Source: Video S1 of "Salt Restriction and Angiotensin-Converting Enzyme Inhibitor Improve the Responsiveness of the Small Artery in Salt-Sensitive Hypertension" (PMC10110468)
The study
The authors use Dahl salt-sensitive rats, a model of salt-sensitive hypertension, kept 12 weeks on high salt or switched to low salt halfway, with or without the ACE inhibitor benazepril. They then test how mesenteric small arteries (MSAs) respond to norepinephrine (NE) and acetylcholine (ACh) in the living, anaesthetised animal.

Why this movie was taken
It illustrates the method of measuring MSA diameter. Proximal small intestine and mesentery lie in a chamber of warm saline, with blood flow maintained; second-order branches are filmed by a high-speed camera on a microscope. Drugs are injected through a femoral vein (10 μg/kg each). Two recordings play side by side, with printed labels: left "MSA vasoconstriction" (the NE test), right "MSA vasodilatation" (the ACh test); matching drug to panel is inferred from these labels. No fluorescent marker is described. Rat group, injection moment, playback speed and scale are not given, and vessel edges are not marked.

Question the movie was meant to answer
Does the inner diameter of the artery change after each drug, and if so how much, when and for how long?

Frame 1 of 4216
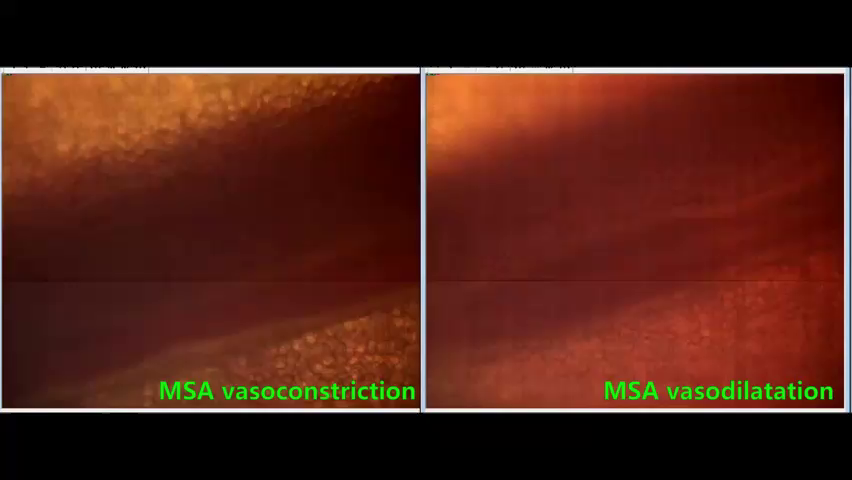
Each recording shows a second-order mesenteric vascular bundle in a living rat, still carrying blood to or from the intestine. Haemoglobin absorbs the light, so the blood-filled vessels form a broad dark band, while the rounded, glistening cells packed along its flanks are probably adipocytes of the perivascular fat. Arteries and veins usually run paired in the mesentery, and the faint paler streaks within the band in the ACh recording may be vessel walls, so the band's full width cannot be taken as the artery's lumen.

Small arteries like these set much of the gut's vascular resistance, because flow depends steeply on radius. Their smooth muscle normally holds partial tone under pressure and sympathetic drive. Injected NE should act on α1-adrenoceptors, raising smooth-muscle calcium and narrowing the lumen. ACh should act on endothelial muscarinic receptors, releasing nitric oxide and hyperpolarizing signals that relax the muscle. Because both drugs are given intravenously, changes in systemic pressure could also alter diameter.

Both vessel bundles are wide and blood-filled now, with no obvious local pinching. This is probably resting tone, but one frame cannot show flow, and the injection time is unknown. The blurred margins also make the inner wall hard to place, so this serves only as a provisional reference.

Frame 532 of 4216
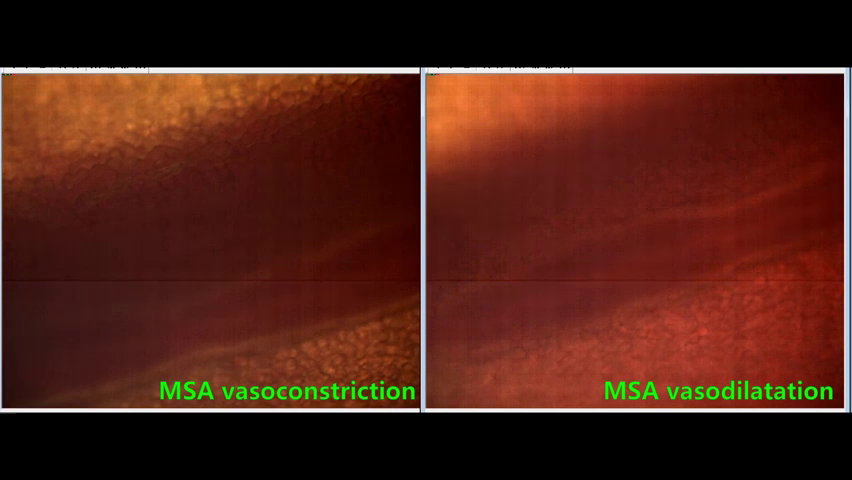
The presumed artery in the NE recording slowly widens, if anything, before any constriction. A pale line inside the band and the pale border against the flanking fat are probably its two walls. The fat-side border drifts steadily outward while the inner line hardly moves, so the channel between them gains roughly a tenth, mostly early in the interval. Adipocytes beside it move the same way, so tissue really moves. Smooth muscle easing under pressure, or rising pressure stretching the wall, would do this, as could slow settling or tilt of the bundle. Nothing shows that NE has acted yet, and resting tone is evidently not perfectly steady.

The early gain in detail is probably video encoding, but the outward drift continues after the picture sharpens. Where adipocyte outlines and fine fibres, probably collagen, overlap the opposite flank of the band, the fading edge is partly fat covering the vessel, so it is a poor guide to a lumen.

In the ACh recording, pale lines run along the vessel axis and persist, which supports paired vessels or their walls. Their spacing to the nearer fat changes only by small, largely reversible shifts, so no sustained response is evident.

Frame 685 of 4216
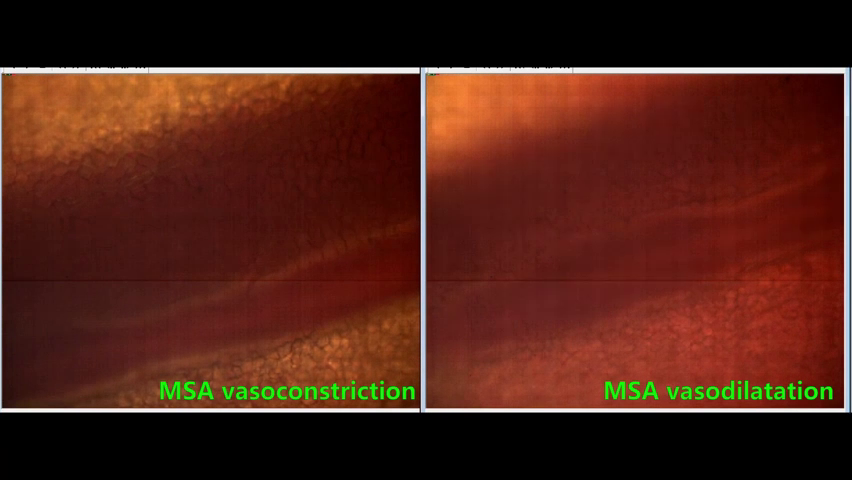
The NE-test artery reaches its widest point and then probably begins to constrict. Its fat-side border drifts outward until about frame 640, then turns and starts inward, taking back about a twentieth of the channel width by the end. The border shared with the broader vessel hardly moves. A change this small could still be bundle movement, but a turn of one wall and not the other is how smooth muscle first shortening under α1 drive would look.

Focus changes at the same time. Cell outlines, probably adipocytes, sharpen over the broad dark band, and the two pale lines become crisp, now clearly bounding a narrower, redder blood-filled channel beside the broader, darker one. This strengthens the case for two paired vessels. The redder one may be the artery, carrying oxygenated blood, but a thinner blood layer or uneven light would look similar. A rise in pressure or tone could lift the bundle into focus, as could breathing, gut movement or refocusing.

In the ACh recording, the vessel lines hold their spacing apart from slight drift, giving no clear sign of relaxation.

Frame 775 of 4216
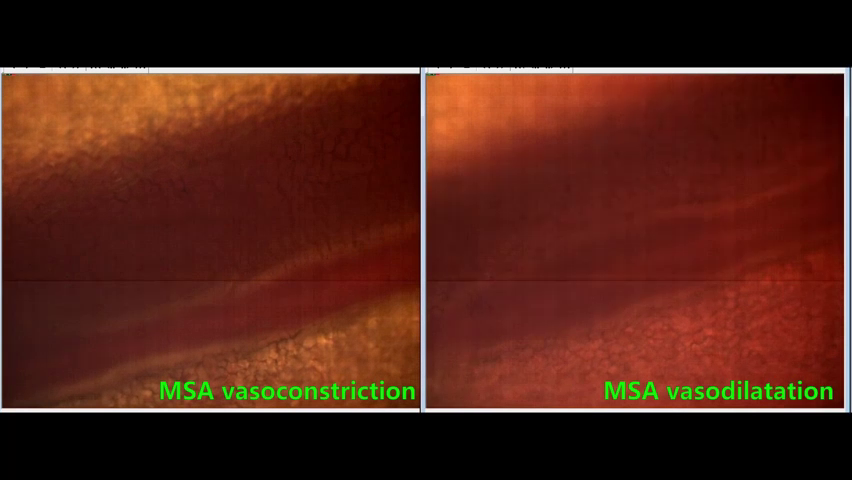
The NE-test artery is now constricting. The fat-side border of the redder channel, the presumed artery, moves inward along the whole visible length, while the border shared with the broader vessel shifts little. The channel loses roughly another tenth of its width in this interval and is about 10 to 15% narrower than at its widest. Flanking adipocytes follow at a slower pace, as loosely attached fat would if pulled by a shrinking vessel; a bundle carried as a unit would move both borders and the fat alike.

Uniform closure along the length fits smooth muscle responding to a circulating agonist. NE acting through α1-receptors and raised calcium is the likely cause, although the injection moment is not shown. Adipocyte outlines over the broad vessel change as the mesentery shifts in depth, so part of the border movement could be focus, but the wall lines themselves stay visible.

In the ACh recording the vessel lines soften but hold their spacing, so relaxation is not evident and that artery probably remains near its earlier tone.

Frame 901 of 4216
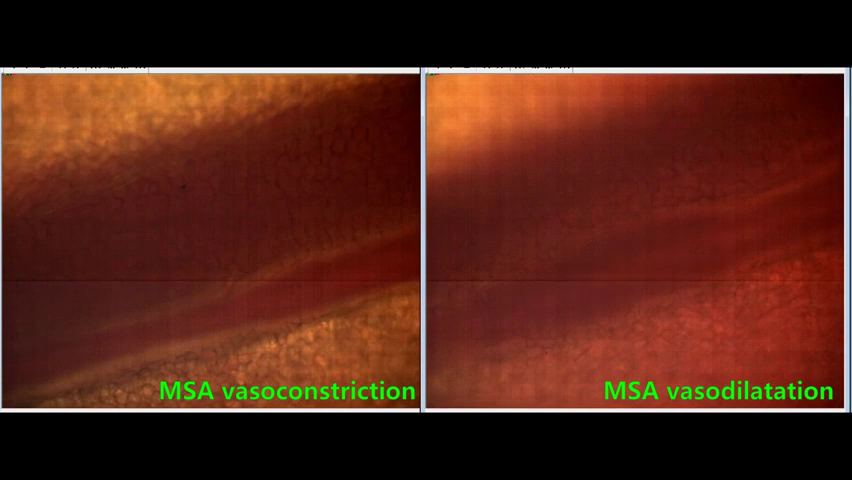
The presumed artery in the NE test keeps constricting at a brisk, steady rate. Its fat-side border advances inward along the visible length, while the border shared with the broader vessel moves much less, so the blood-filled channel narrows by about a fifth in this interval. It is now a quarter to a third narrower than at its widest near frame 640, with no rebound.

This steady closure fits smooth muscle shortening after circulating NE, probably through α1-receptors, rising calcium and myosin activation. The other wall may be tethered to the broader vessel, presumably the vein. The pale fat-side wall also looks somewhat broader, as expected if a shortening wall thickens, but focus changes could do the same. Tilt of the bundle could contribute, though it would not readily explain one wall travelling so much farther than the other.

In the ACh recording, cells sharpen over the vessels while the flanking fat blurs, suggesting a depth shift; the channel shows no clear widening.

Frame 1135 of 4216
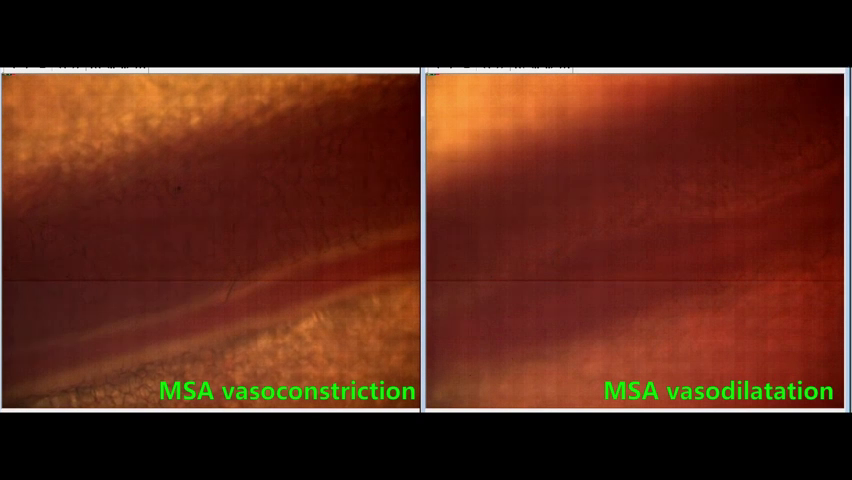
The presumed artery in the NE test constricts further but more slowly, losing about another sixth to a fifth of its width since frame 901. It is now about 40% narrower than before the response. The fat-side border still advances, fat follows it inward, and the shared border leans in slightly too. Both pale walls look broader, consistent with shortening smooth muscle bunching into a thicker ring around a smaller lumen, although focus contributes. The adjoining broad vessel, presumably a vein, keeps nearly the same width, which makes simple tilt or displacement of the bundle less likely.

NE usually raises arterial pressure, which would stretch this wall, so narrowing probably reflects active, α1-driven contraction. A 40% smaller lumen would raise local resistance more than sevenfold, but flow is not measured here.

In the ACh recording the whole bundle shifts to one side and back around frames 950 to 1050. After that the nearer fat moves outward farther than the inner stripe, so the channel between them widens by roughly 5 to 8%. This may be the start of endothelium-dependent relaxation; the fat also blurs, so focus could account for some of it.

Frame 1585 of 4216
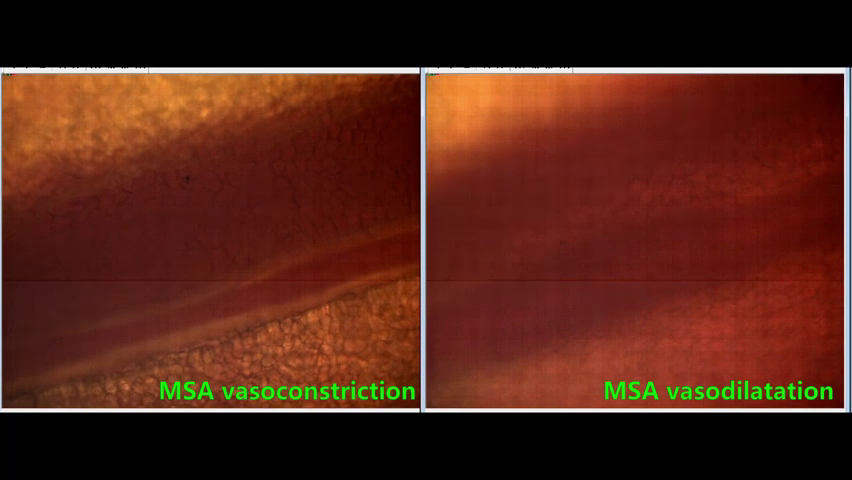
The ACh-test artery now appears to relax. The inner stripe and the nearer fat, which drifted together earlier, move in opposite directions, and the channel between them becomes about 12 to 20% wider than before the change began. A rigid shift of the bundle cannot do this. ACh acting on endothelial muscarinic receptors, with nitric oxide and hyperpolarization relaxing the muscle, is the likely cause. However, adipocytes come into focus over the inner stripe as the fat edge softens, so the size is uncertain and the dilation is probable, not proven.

The presumed artery in the NE test reaches its narrowest and levels off. The channel closes a little further until about frame 1265, to roughly half of its pre-response width, then holds. Later the two pale borders shift together. Contraction persists without rebound, as expected if α1-driven calcium entry and sensitisation of the contractile machinery still outweigh distending pressure.

The presumed vein hardly changes width. Adipocytes on its far flank shift slightly outward as its border with the artery shifts the same way, which gives no support for strong venous constriction.

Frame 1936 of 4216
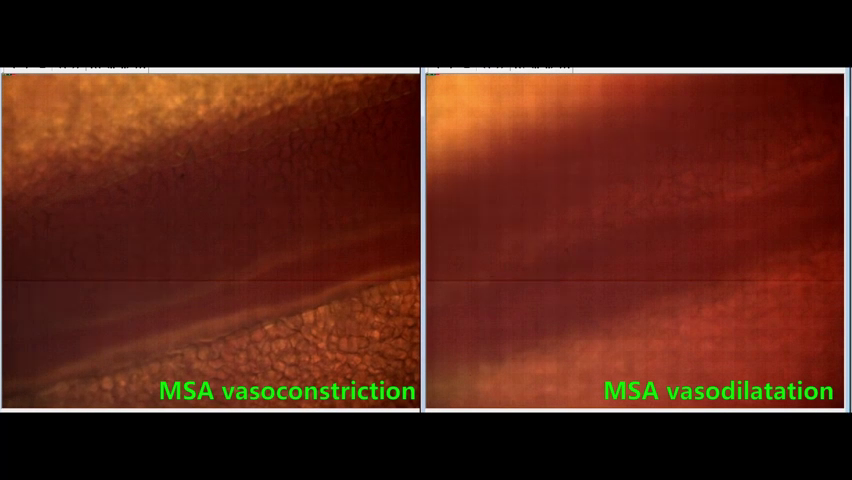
The presumed artery in the NE test holds most of its constriction but may be starting to loosen. The fat-side wall stays almost still, while the border shared with the broad vessel creeps away from it, so the channel regains roughly a tenth of its narrowed width. It remains about 40% below its earlier width. In smooth muscle generally, tone can be held at modest calcium by slowly cycling myosin and reduced myosin phosphatase activity, while circulating NE is cleared; how much of either applies here is unknown. Rat mesenteric fat also takes up NE and weakens the contraction of the arteries it surrounds (PMC5296360), so these adipocytes could shorten the drive.

The artery and broad vessel darken together, which favours lighting or depth over slower flow and greater oxygen extraction. Adipocytes sharpen along the broad vessel's far flank, where a fine line, perhaps its wall or a collagen fibre, emerges.

The ACh-test channel stays wide. Small drifts carry the fat flank and inner stripe, but their separation remains clearly greater than before the widening. Relaxation, if that is the cause, is being maintained.

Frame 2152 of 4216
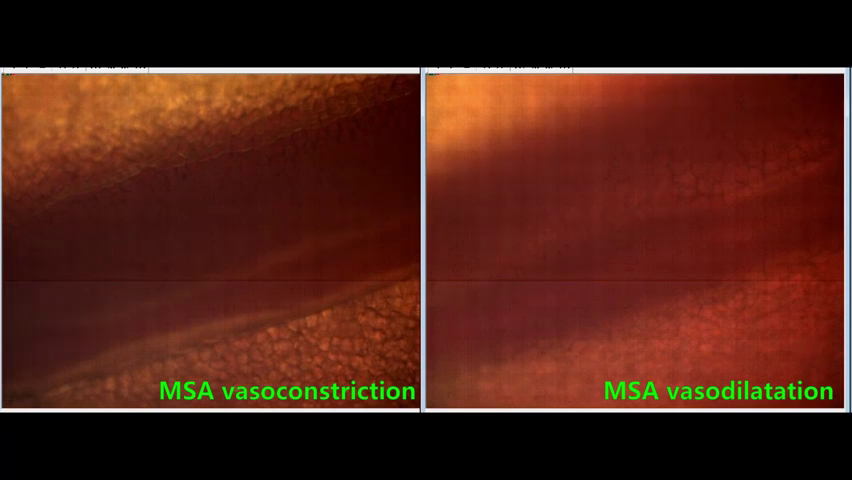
The presumed artery in the NE test is reopening slowly. The channel regains a further tenth or so of its narrowed width. At first only the border shared with the broad vessel moves away; then, from about frame 2050, the fat-side wall stops holding and begins to move outward too. The vessel is still about a third narrower than before the response. This is the order expected as circulating NE is taken up and broken down, α1 drive fades and pressure stretches the wall again, though clearance itself is not visible.

Along the broad vessel's far flank, the fine line becomes much clearer as the overlying adipocytes come into focus, while hardly changing position. It could be the presumed vein's wall or a collagen fibre. As the artery's shared wall advances, the broad vessel loses a few percent of its width from that side, perhaps because the artery presses into it.

In the ACh recording, adipocytes beside the vessel sharpen, soften and sharpen again, probably through breathing or gut movement. The channel nevertheless keeps its extra width, so the probable relaxation persists.

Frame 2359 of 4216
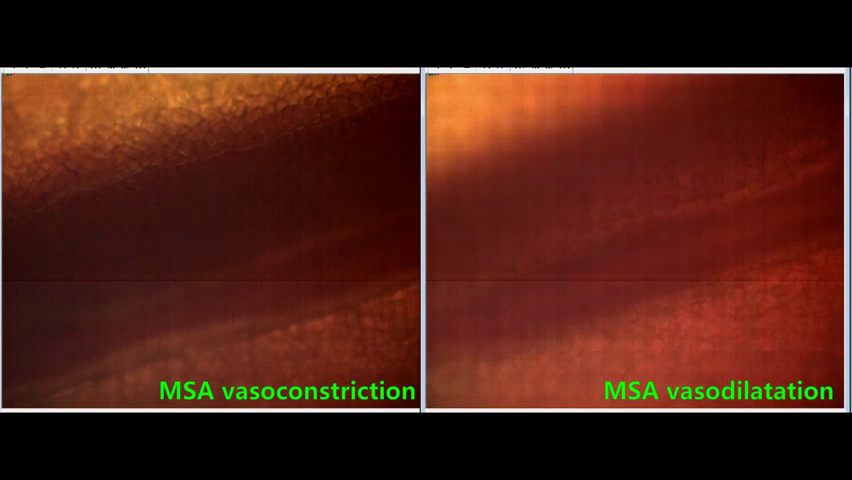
The presumed artery in the NE test is clearly relaxing. Its fat-side wall and the adjacent fat move outward, reversing the path they took during constriction, while the border shared with the broad vessel edges the opposite way. The channel gains nearly a fifth to a quarter in this interval and is now only about 20% below its pre-response width. Both walls moving apart cannot be simple displacement of the bundle.

This fits falling α1 drive: as circulating NE is taken up and broken down, smooth-muscle calcium drops and pressure stretches the wall. The adipocytes beside the artery blur as those on the opposite flank sharpen, so focus adds uncertainty to the amount but not to the direction. The broad vessel is now about a tenth narrower than before the constriction, even though the artery is opening. A delayed venous response, compression by the artery or sliding fat could each explain that.

In the ACh recording the inner stripe becomes more distinct and the channel gives back about half or more of its extra width. The probable dilation is therefore fading, as expected for a short-lived agonist that cholinesterases destroy, although the returning focus contributes.

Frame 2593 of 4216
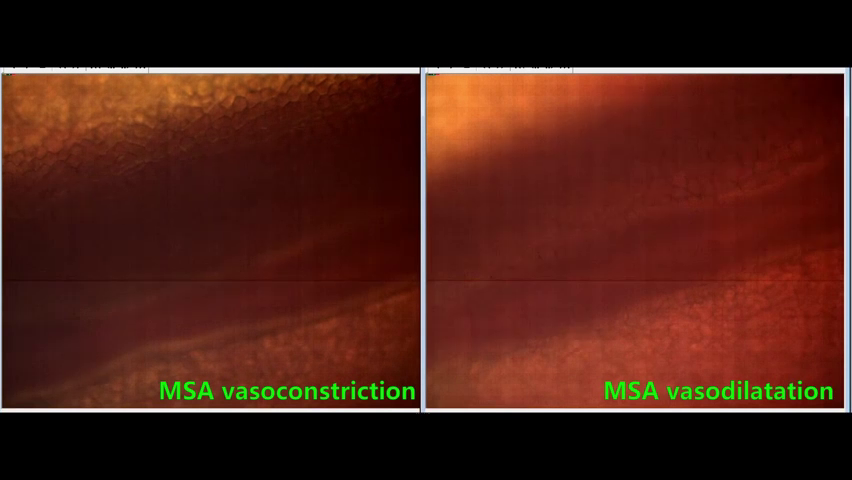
The presumed artery in the NE test has almost completed its reopening. Its fat-side wall moves farther outward until about frame 2500, and the channel ends within about a tenth of its width before the response. Smooth muscle has therefore probably lost most of its NE-induced tone, as expected once α1 drive falls and distending pressure dominates. From about frame 2500 the walls also jitter together, probably with breathing or gut movement, which blurs the exact endpoint.

The broad vessel, presumably a vein, starts to widen. Fat and fine fibres along its far flank retreat outward, while its border with the artery stays nearly in place, so its dark blood column regains some width. Returning inflow, or fading venous adrenergic tone, could be refilling it; NE does contract mesenteric veins in the dog (PMC1183225). The far-flank line fades and breaks up as adipocytes shift, so thinning fat cover could also contribute.

In the ACh recording, adipocytes sharpen and the vessel-line spacing changes little, leaving at most a small remainder of the earlier widening.

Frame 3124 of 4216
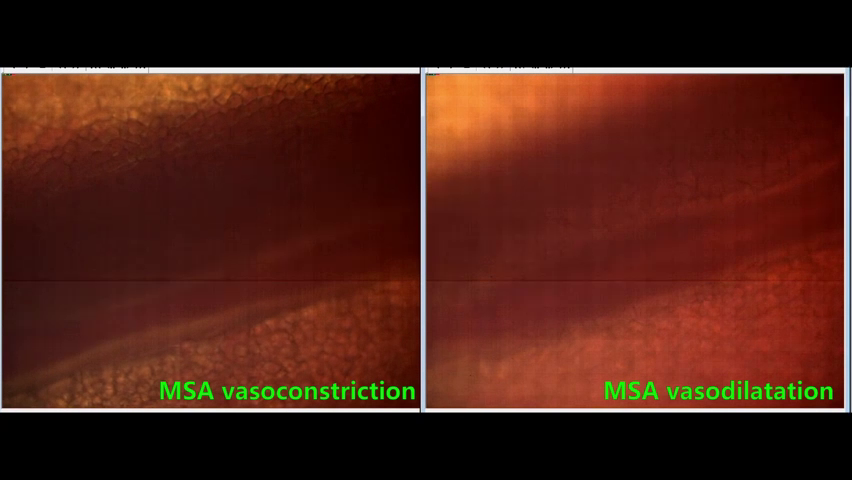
The presumed artery in the NE test constricts a second time. The channel is nearly fully open at about frame 2700; the fat-side wall then advances inward along the visible length, and by the end the channel is about a quarter to a third narrower. The shared border hardly moves, and the flanking fat follows the advancing wall, just as in the first response. Tilt or focus alone would be unlikely to repeat that pattern.

This second contraction is shallower than the first and begins after a nearly complete recovery. A second dose or delayed NE could cause it, as could a reflex rise in sympathetic drive, a myogenic response to returning pressure, or spontaneous vasomotion. No injection mark or pressure trace separates them, so it cannot safely be counted as part of the first NE response.

The broad vessel does not narrow with the artery. Fat on its far flank retreats outward until about frame 2800 and then holds, so its dark column is, if anything, a little wider.

In the ACh recording, the nearer flank and inner stripe return to about their earlier spacing near frame 2800 and stay close to it, so the probable dilation has essentially ended. Small shared movements fit breathing or gut motion.

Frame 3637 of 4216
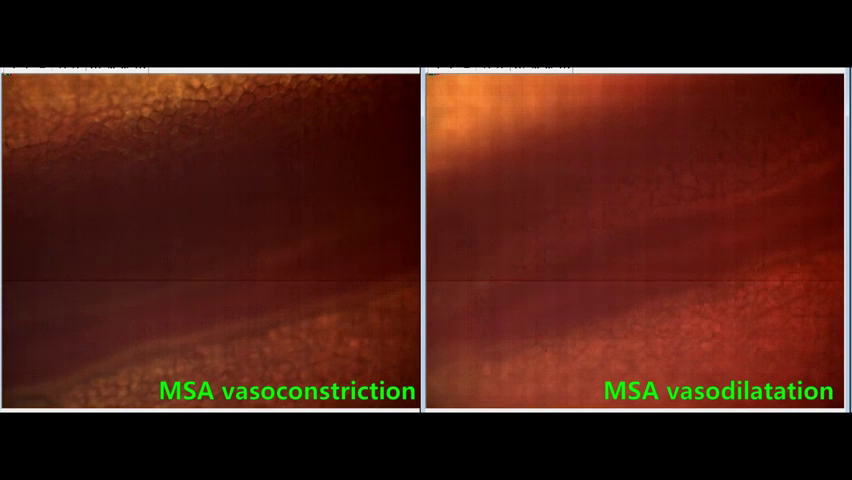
The presumed artery in the NE test relaxes again after its second constriction. Its fat-side wall moves steadily outward while the border shared with the broad vessel stays nearly in place, and the channel regains about a quarter of its narrowed width. It is back near its width before the first response, or somewhat below it at one end of the field. Falling contractile drive lets pressure stretch the wall slowly in this way. The shared border is faint and both walls soften, so the exact width is uncertain, but the outward movement is sustained along the length and the fat partly follows it.

A second cycle of closing and reopening suggests that this smooth muscle is still responsive and was not held in a single long contraction. What triggered that cycle is not shown.

Along the broad vessel's far flank, adipocyte outlines come and go and its width changes little, so venous refilling is not advancing clearly here.

In the ACh recording, adipocytes sharpen over the vessels. The channel gains only a few percent between the inner stripe and the nearer fat, within what focus and tissue movement could produce.

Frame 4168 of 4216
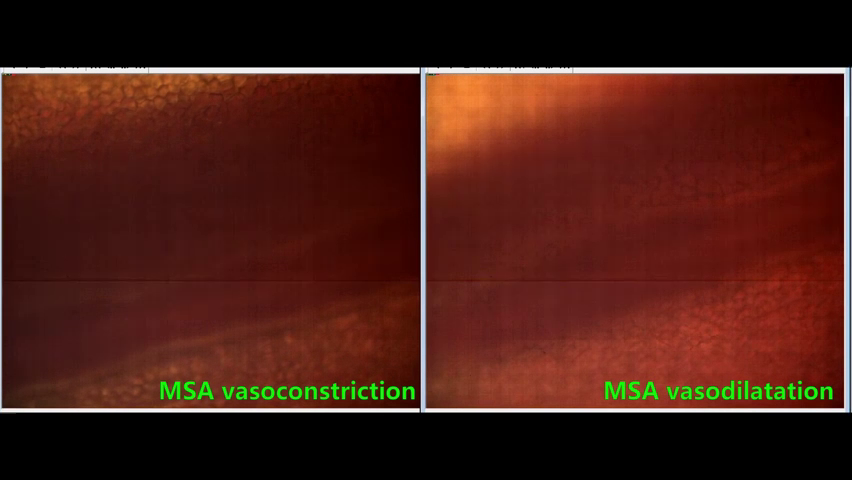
The presumed artery in the NE test finishes reopening. Its fat-side wall moves a little farther outward and the border shared with the broad vessel drifts the opposite way, so the channel widens by a further fifth or so before levelling off near frame 4000. It now matches or slightly exceeds its width before the first constriction. Contractile drive has probably fallen to its earlier level or below it, or pressure is higher, but the faint shared border leaves about a tenth of uncertainty.

The broad vessel, presumably a vein, widens as well. Recognisable adipocytes along its far flank travel gradually outward, so this is real tissue movement and not just outlines fading in and out. With both vessels widening together, returning inflow and loss of adrenergic tone are reasonable explanations, although fat sliding over the vessel or a tilt would look similar.

In the ACh recording, the channel widens slightly again, to about a tenth above its early spacing, while sharing some movement with the surrounding tissue. This could be a small spontaneous loss of tone, but it is close to the limit set by soft edges, so it should not be read as a second ACh response.

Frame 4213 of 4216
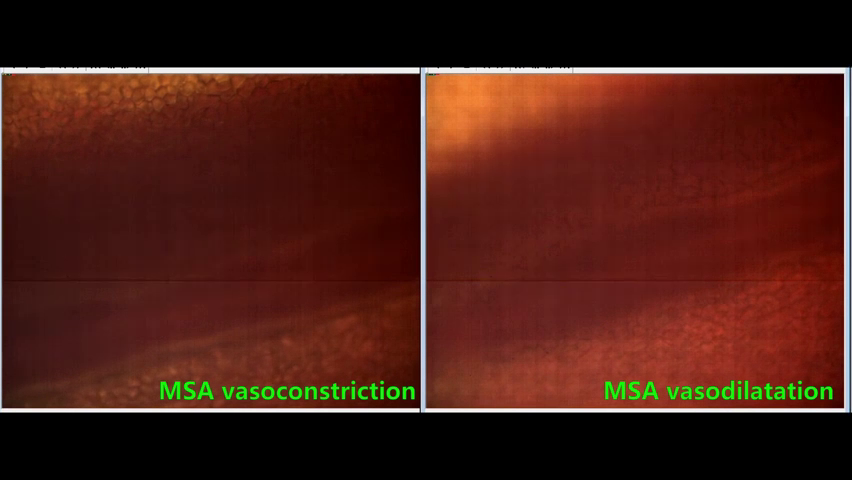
Neither artery visibly changes tone as the recordings end. In the NE test, the presumed artery stays reopened and its two pale borders keep their spacing, so smooth-muscle force and distending pressure appear balanced again. The adipocytes beside the broad vessel sharpen and soften but do not travel farther. In the ACh recording, the flanks and inner stripe only flicker slightly and return, as breathing or gut movement could cause.

Over the whole movie, the NE-test artery begins to narrow at about frame 650, loses roughly 40% to half of its width by about frame 1265, and reopens almost fully between about frames 1900 and 2700. It then constricts again, less deeply, to about frame 3100 and reopens once more. The first cycle is consistent with a transient α1-driven contraction; the cause of the second is unknown. The ACh-test artery probably dilates from about frame 1050, by perhaps 12 to 20% at most, and returns close to its earlier width by about frame 2800. Focus changes accompany that widening, so its size is less secure than the NE response.

